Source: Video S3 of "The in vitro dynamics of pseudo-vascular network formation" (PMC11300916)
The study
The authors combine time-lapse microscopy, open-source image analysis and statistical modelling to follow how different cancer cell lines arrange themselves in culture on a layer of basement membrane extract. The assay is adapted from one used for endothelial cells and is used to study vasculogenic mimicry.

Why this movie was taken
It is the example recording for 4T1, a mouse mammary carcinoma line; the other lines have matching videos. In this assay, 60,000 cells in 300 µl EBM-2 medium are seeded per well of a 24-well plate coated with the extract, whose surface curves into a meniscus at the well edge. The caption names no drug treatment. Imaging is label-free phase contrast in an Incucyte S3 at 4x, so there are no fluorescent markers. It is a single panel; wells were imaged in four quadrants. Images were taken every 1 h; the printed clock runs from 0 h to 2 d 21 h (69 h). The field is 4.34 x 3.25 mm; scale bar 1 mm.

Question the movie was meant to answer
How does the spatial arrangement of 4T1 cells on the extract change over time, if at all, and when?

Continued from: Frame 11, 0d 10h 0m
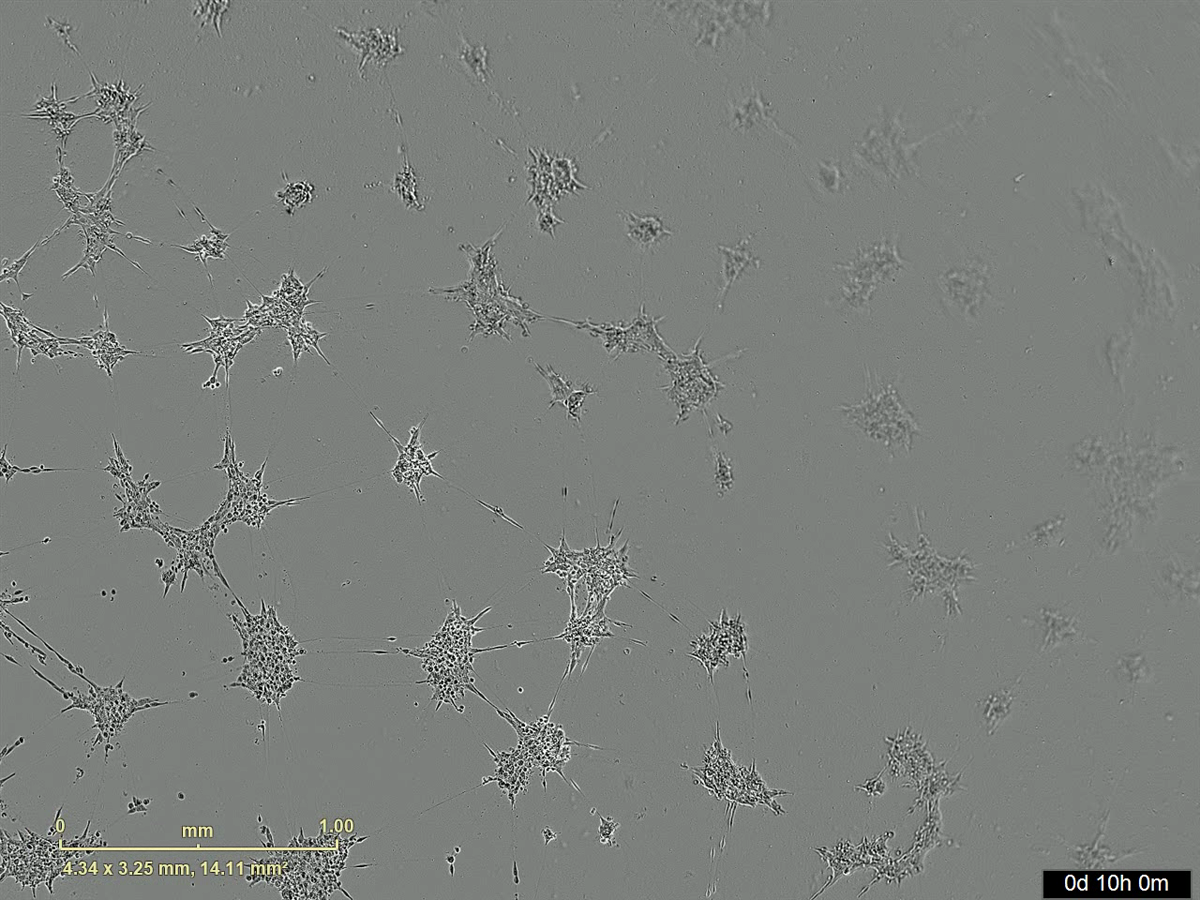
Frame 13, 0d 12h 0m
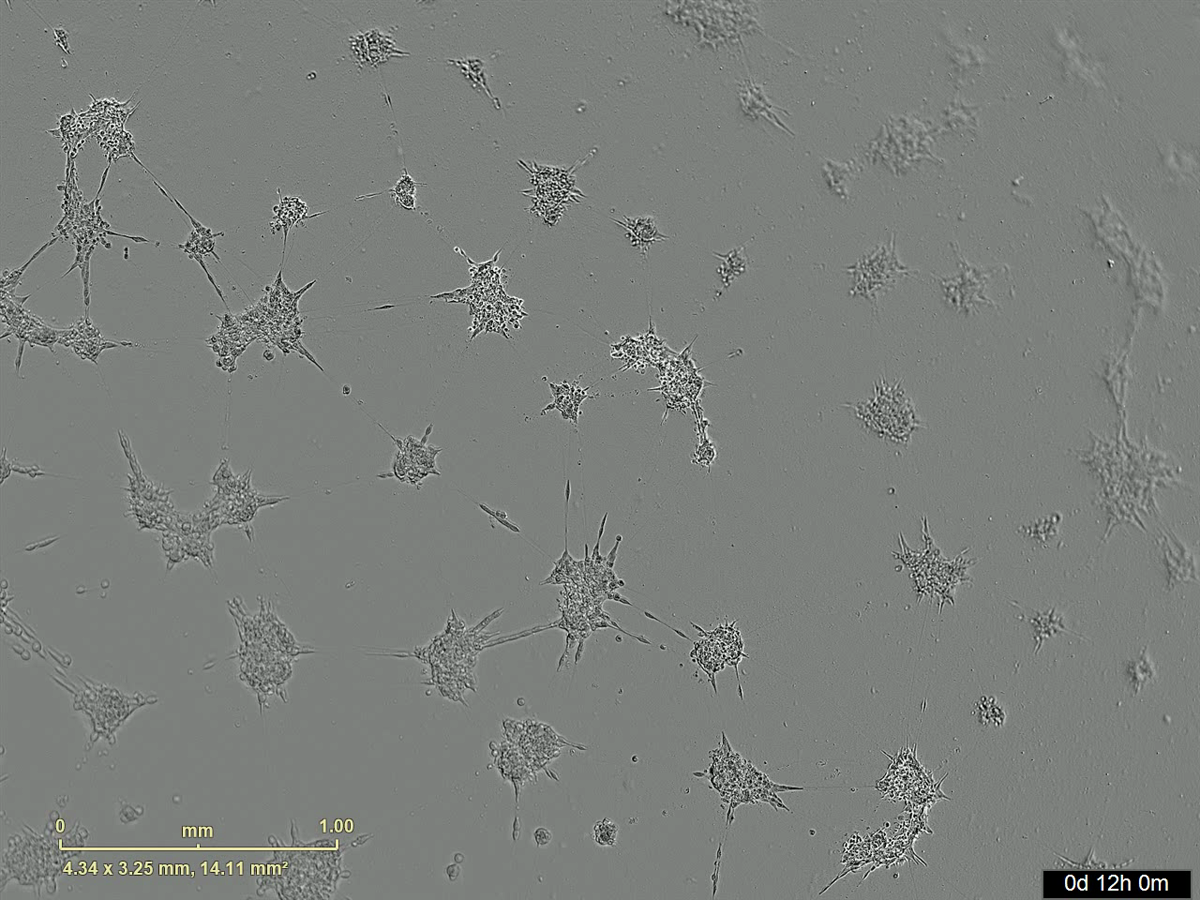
The 4T1 islands keep compacting, and multicellular cords fail within an hour or two while cells build slender new bridges elsewhere. The cord between the two upper central islands parted by 11 h, its ends withdrawing into rounder masses, as did the link from the large island to the merged cluster below. The V-shaped cluster held its recent cord at 11 h but lost it by 12 h. The central ring closed its hole progressively and is now a solid mass, which fits contractile, cohesive cells minimising free edge.

Against that, stretched cells have joined the upper-left ring through a small cluster to the elongated island beyond, and that island gained a tie to another small cluster. The lone spindle cell stays in its gap, and another lies along a fine line between islands, so these tracks probably support single cells better than crowded cords. Whether the cells are migrating or being held under tension is unclear. Lower interior softening is defocus.

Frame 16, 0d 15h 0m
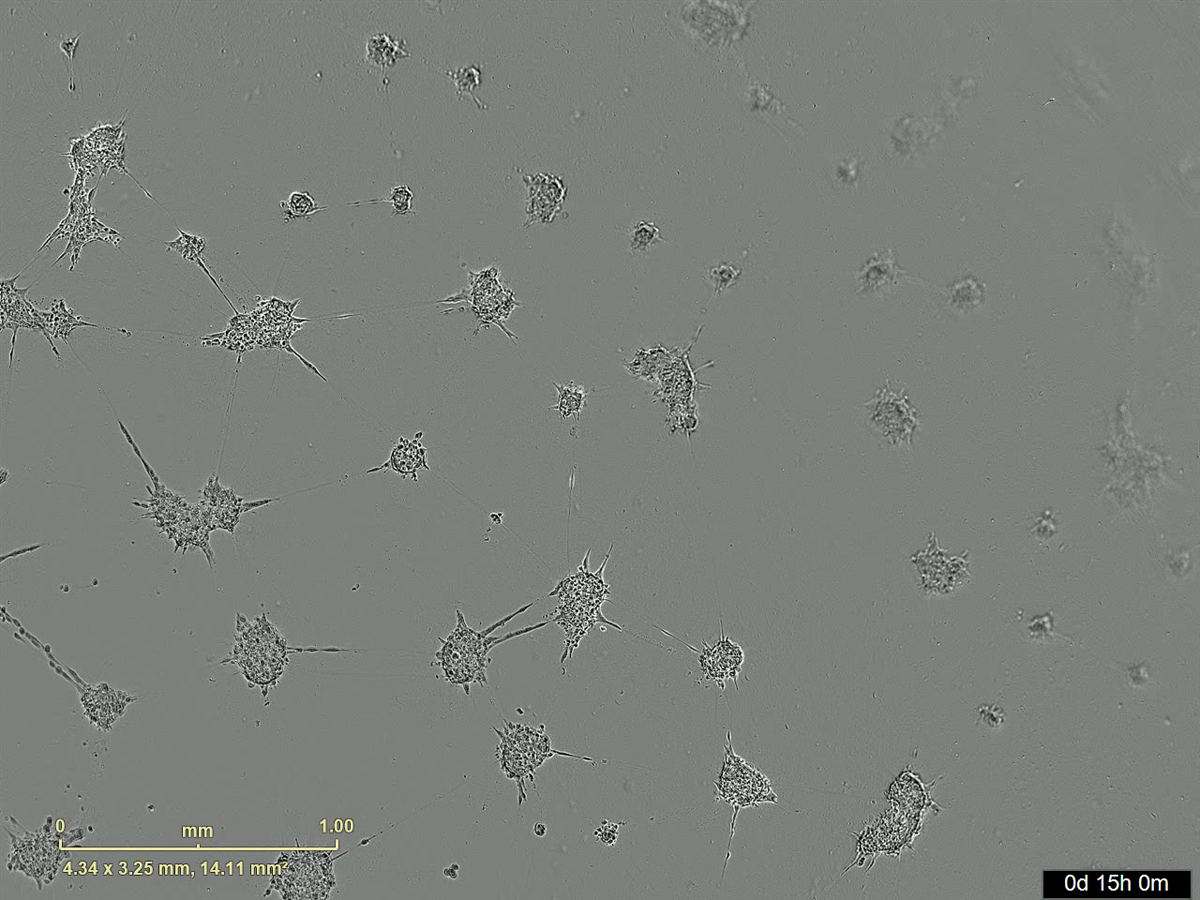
The 4T1 islands continue to pull inward, and most of their remaining broad ties have now gone. The two-lobed island at the lower right drew its lobes together into one curved mass, though its inner side is still slightly indented, while the crescent-shaped island above the centre absorbed the small cluster trailing from it. In the upper left, the cords below the former ring and out to its small satellite held until 14 h, then parted by 15 h. This staggered failure again suggests that cohesion and contractility inside islands outweigh the cords' hold.

Single cells show that the tracks permit movement: the spindle cell beside the elongated island shifted about 140 µm toward it by 13 h, then stayed put, so at least this one was migrating, or being drawn along. Another on a fine line rounded up by 13 h and stayed compact; detachment, death or division are all possible. New bridges form but can be brief: one between two upper central islands joined by 13 h and was lost by 15 h.

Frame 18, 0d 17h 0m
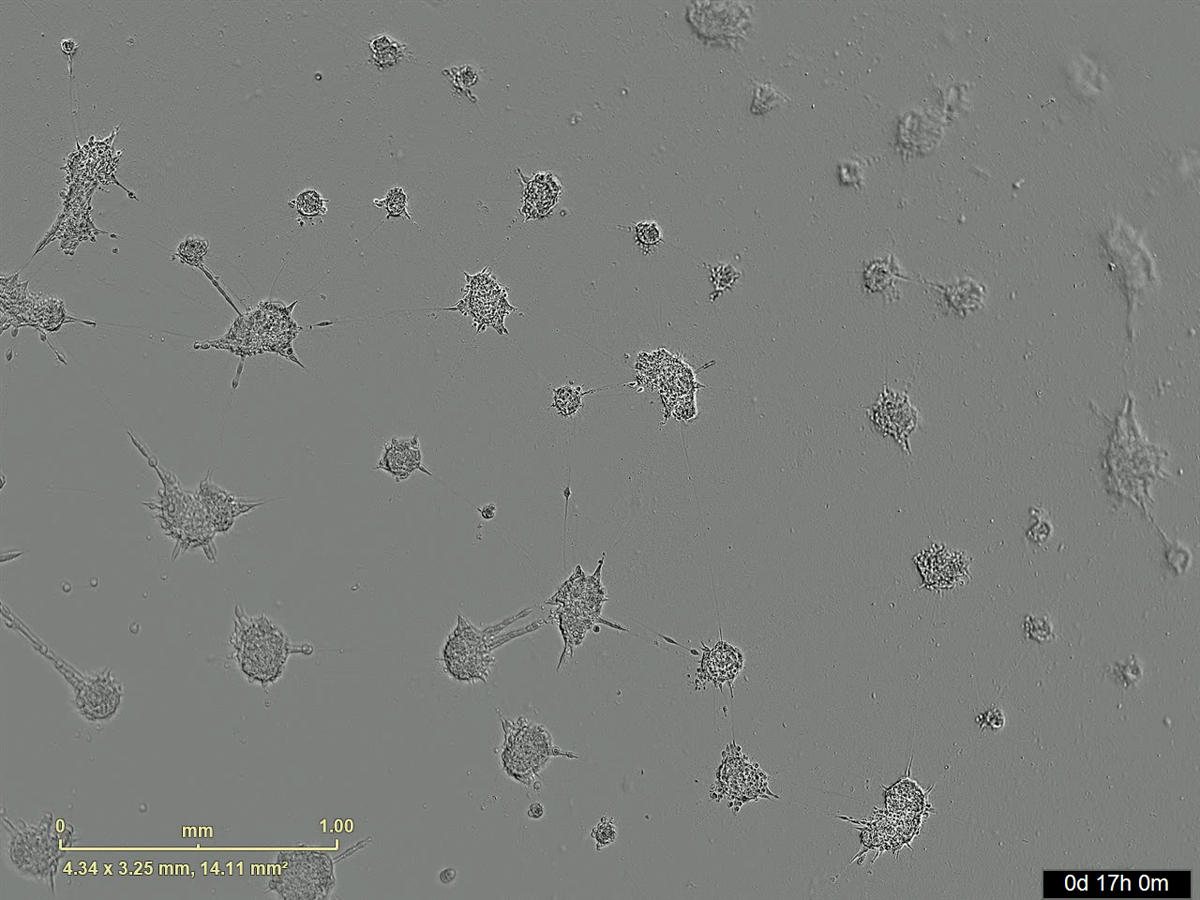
The 4T1 islands have shifted from breaking cords to pulling in their remaining arms, and they are doing so almost without moving. The triangular lower island drew its long downward arm into a short stub tipped by a rounded cell by 16 h and lost it by 17 h. The spike of the lower-interior island shortened over the same steps into a blunt club. Arm cells are probably losing their outer grip and being hauled back by contractility and cohesion. Because neighbouring islands hold their spacing, their bodies are probably still anchored, or the pull between them is weak.

Bridging continues at single-cell scale. The small round island and the central one now have two separate stretched cells along the fine line between them, where one island had extended an arm. A thin chain joined the crescent above the centre to a small cluster beyond it at 16 h but was gone an hour later. The paired cords to the central island's left neighbour persist, so not every broad tie is doomed. Softer interior texture is defocus.

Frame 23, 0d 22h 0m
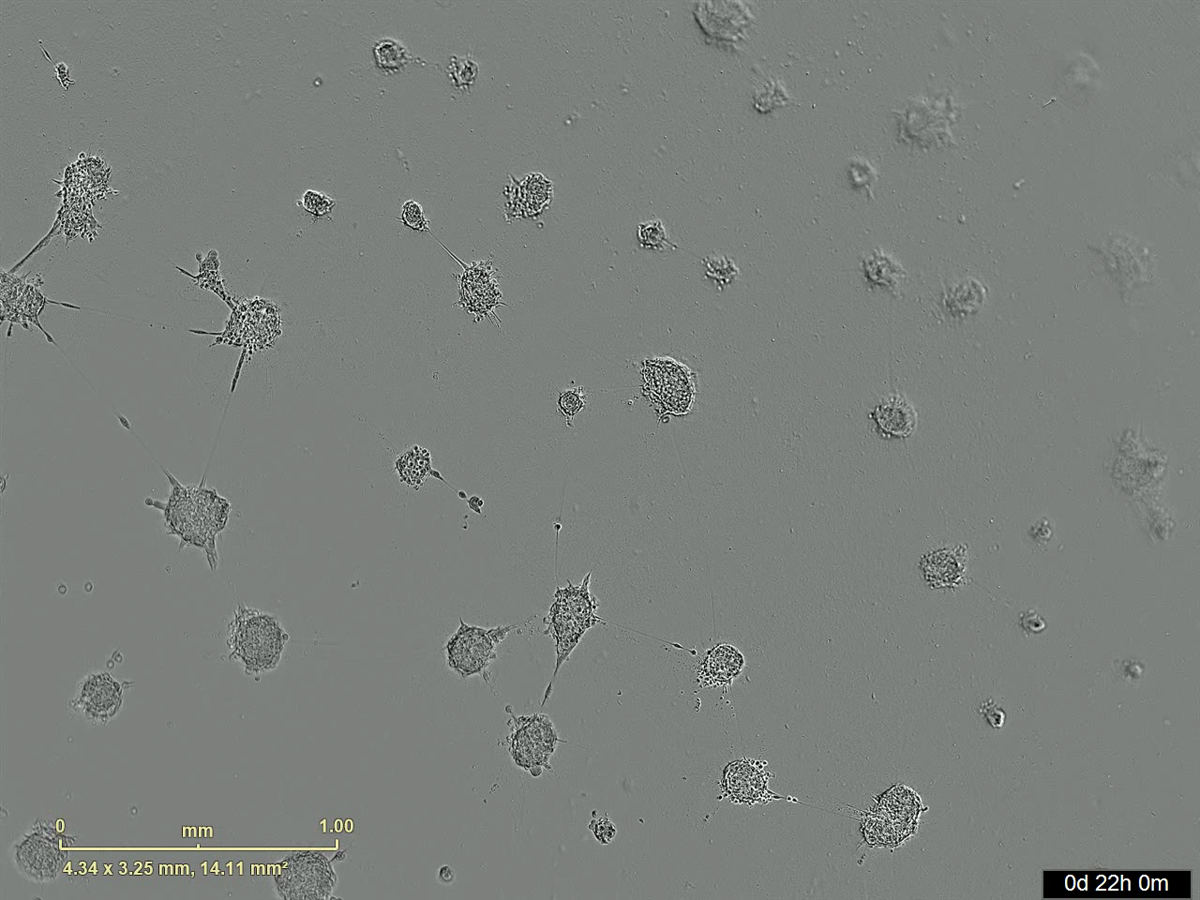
The 4T1 islands are finishing their shift to compact masses, and some now draw toward each other along thin ties. The long arm at the left edge and the triangular island's upper spike both held at 18 h and were gone by 19 h, leaving smoother islands. The paired cords to the central island's left neighbour thinned to one strand by 20 h and ended as a stub. The crescent rounded off, as contractile, cohesive cells would.

Islands no longer all hold their spacing. A small upper island closed on its neighbour by about 125 µm, the pair joined by a fine line by 20 h that had become a taut cord at 22 h, and the elongated upper-left island and its satellite closed by about 150 µm. The tie probably transmits pull, and smaller clusters may resist less, though shared migration would look similar. The lone spindle cell slid steadily about 120 µm toward the central island while rounding, and another was absorbed by its island. Bridging continues: the central island grew an arm that reached the lower one.

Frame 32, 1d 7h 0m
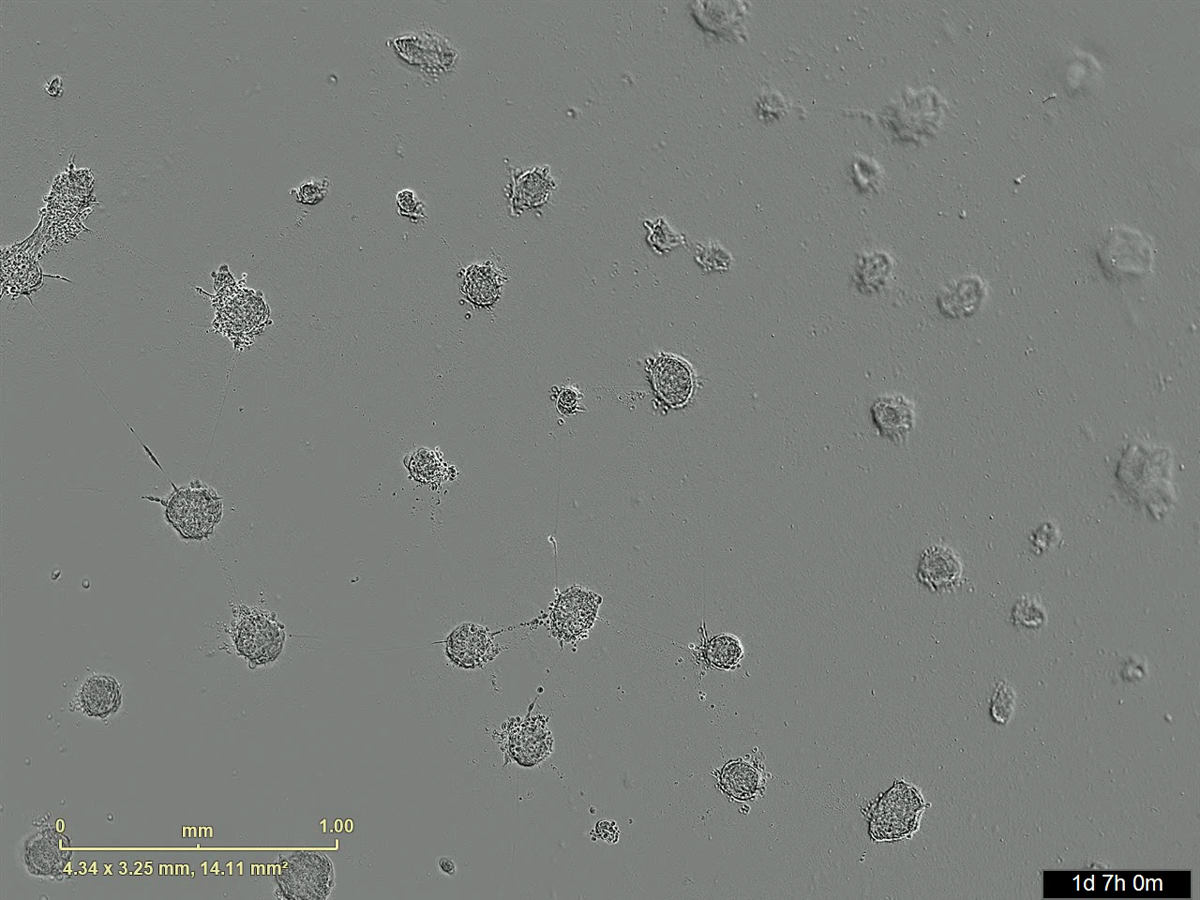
The 4T1 islands are moving from rounding up to fusion: neighbours close together coalesce, while more distant ones lose their ties and stay separate. The upper left pair drew together, touched at about 1d 2h and formed one elongated mass by 1d 4h, still not rounded at 1d 7h. The island left of centre reeled in its satellite over about seven hours, and the left-edge pair shortened and thickened its cord into a broad bridge. Cohesion and contractility probably drive both approach and merging.

The taut cord I noted at 22 h parted within the next hour, and its two islands moved about 35 µm apart at once, then kept a nearly constant spacing to 1d 7h. Recoil followed by no further approach is what a loaded tie would give when cut, so the cord was probably carrying tension. The central island's new arm was lost by 1d 0h. Fine lines still carry a few single cells, and a beaded tie reaches the central island's left neighbour, so some gel contact persists. Islands have not obviously enlarged, but compaction could hide proliferation. Granules near some islands may be shed cells or fragments.

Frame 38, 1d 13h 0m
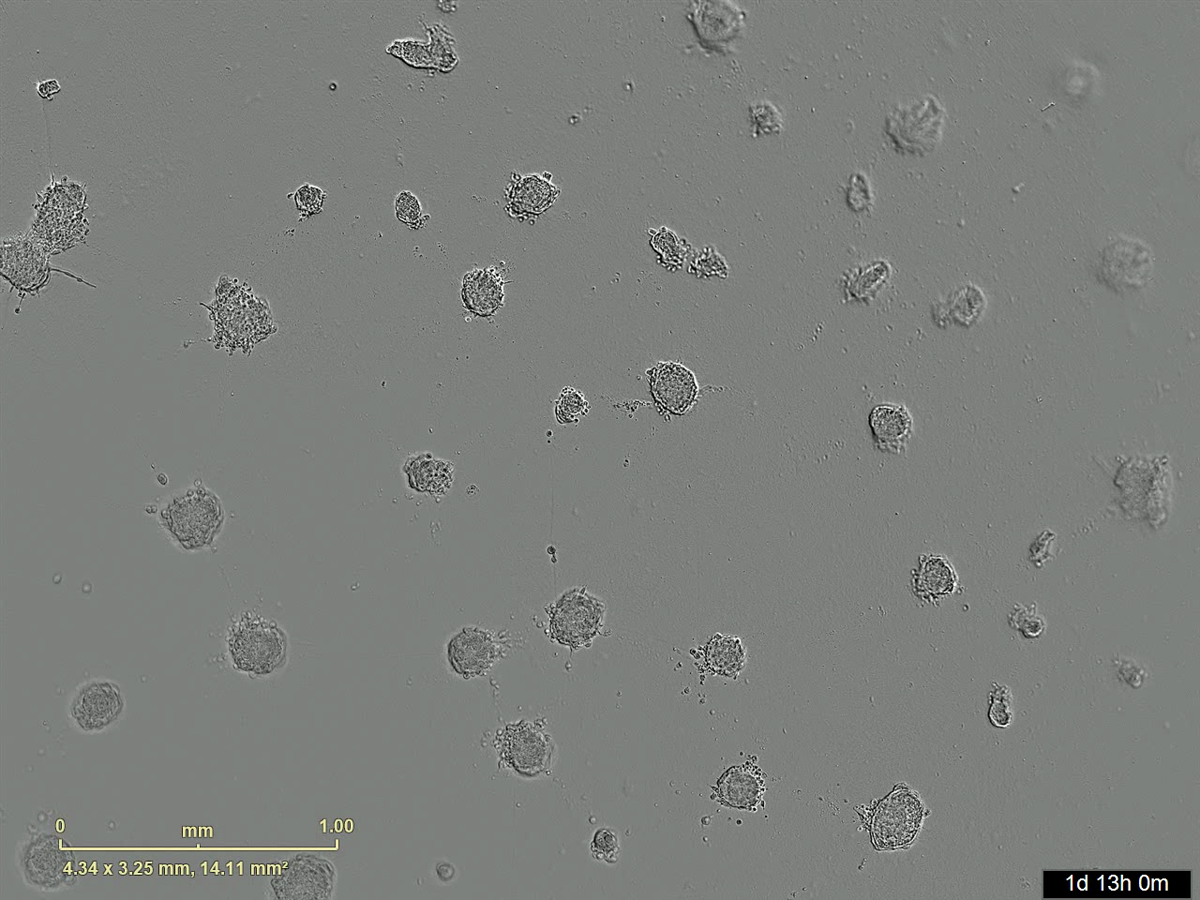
The 4T1 islands are becoming isolated, compact aggregates: their last ties fail, and only very close neighbours still come together. The beaded tie from the central island to its left neighbour was gone by 1d 8h. The central and lower islands then formed a thin link, stretched between them at 1d 9h and lost by 1d 10h. Cells can therefore still bridge gaps, but such links no longer hold, probably because cohesion and contractility within islands exceed their grip outside.

The left-edge pair shortened its bridge until the two bodies met broadly, and two small upper islands slowly closed to within roughly 20 µm of each other, with a few rounded cells in the gap. The elongated mass formed by fusion did not round up: it put out an arm of cells near one end and became L-shaped, so reshaping is slow and uneven.

The stretched cell beside the left island shortened over hours to a small rounded body, consistent with lost traction, detachment or death. Another small body remains on a fine line, so some lines outlast the cords. Most islands barely moved or enlarged.

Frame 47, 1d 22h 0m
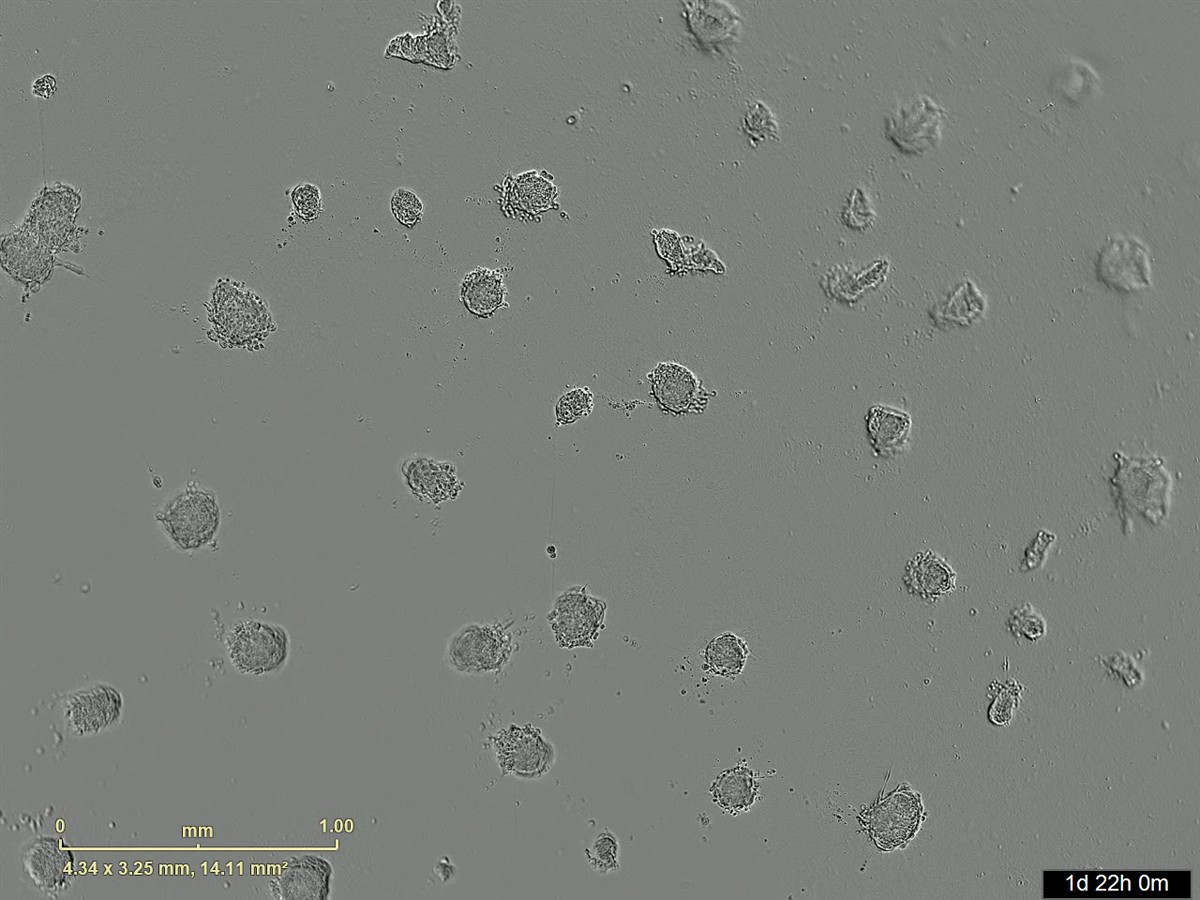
The 4T1 cells are now mostly holding a stable pattern of separate islands, with slow fusion only where neighbours already touch or nearly touch. The two small upper islands came into contact at about 1d 15h, kept a narrow cleft between them until about 1d 18h, and by 1d 22h form one continuous but still notched mass. The arm of the L-shaped upper mass lengthened and by about 1d 18h met the small cluster beyond it. The left-edge pair has broadened its junction, probably as cadherin contacts and contractility act across it.

Rounding is not a universal endpoint. Several islands toward the well edge became angular or elongated, more than focus alone would explain, and some small ones there spread to cover up to about half as much area again, while the large interior islands kept theirs. Renewed spreading on the gel or division could explain this. The lower right island now bears fine straight spikes, so local adhesion and pulling on the gel probably continue there. The body on the central fine line stayed put, so this line now outlasts movement along it. No cord network re-formed, and most islands hardly moved.

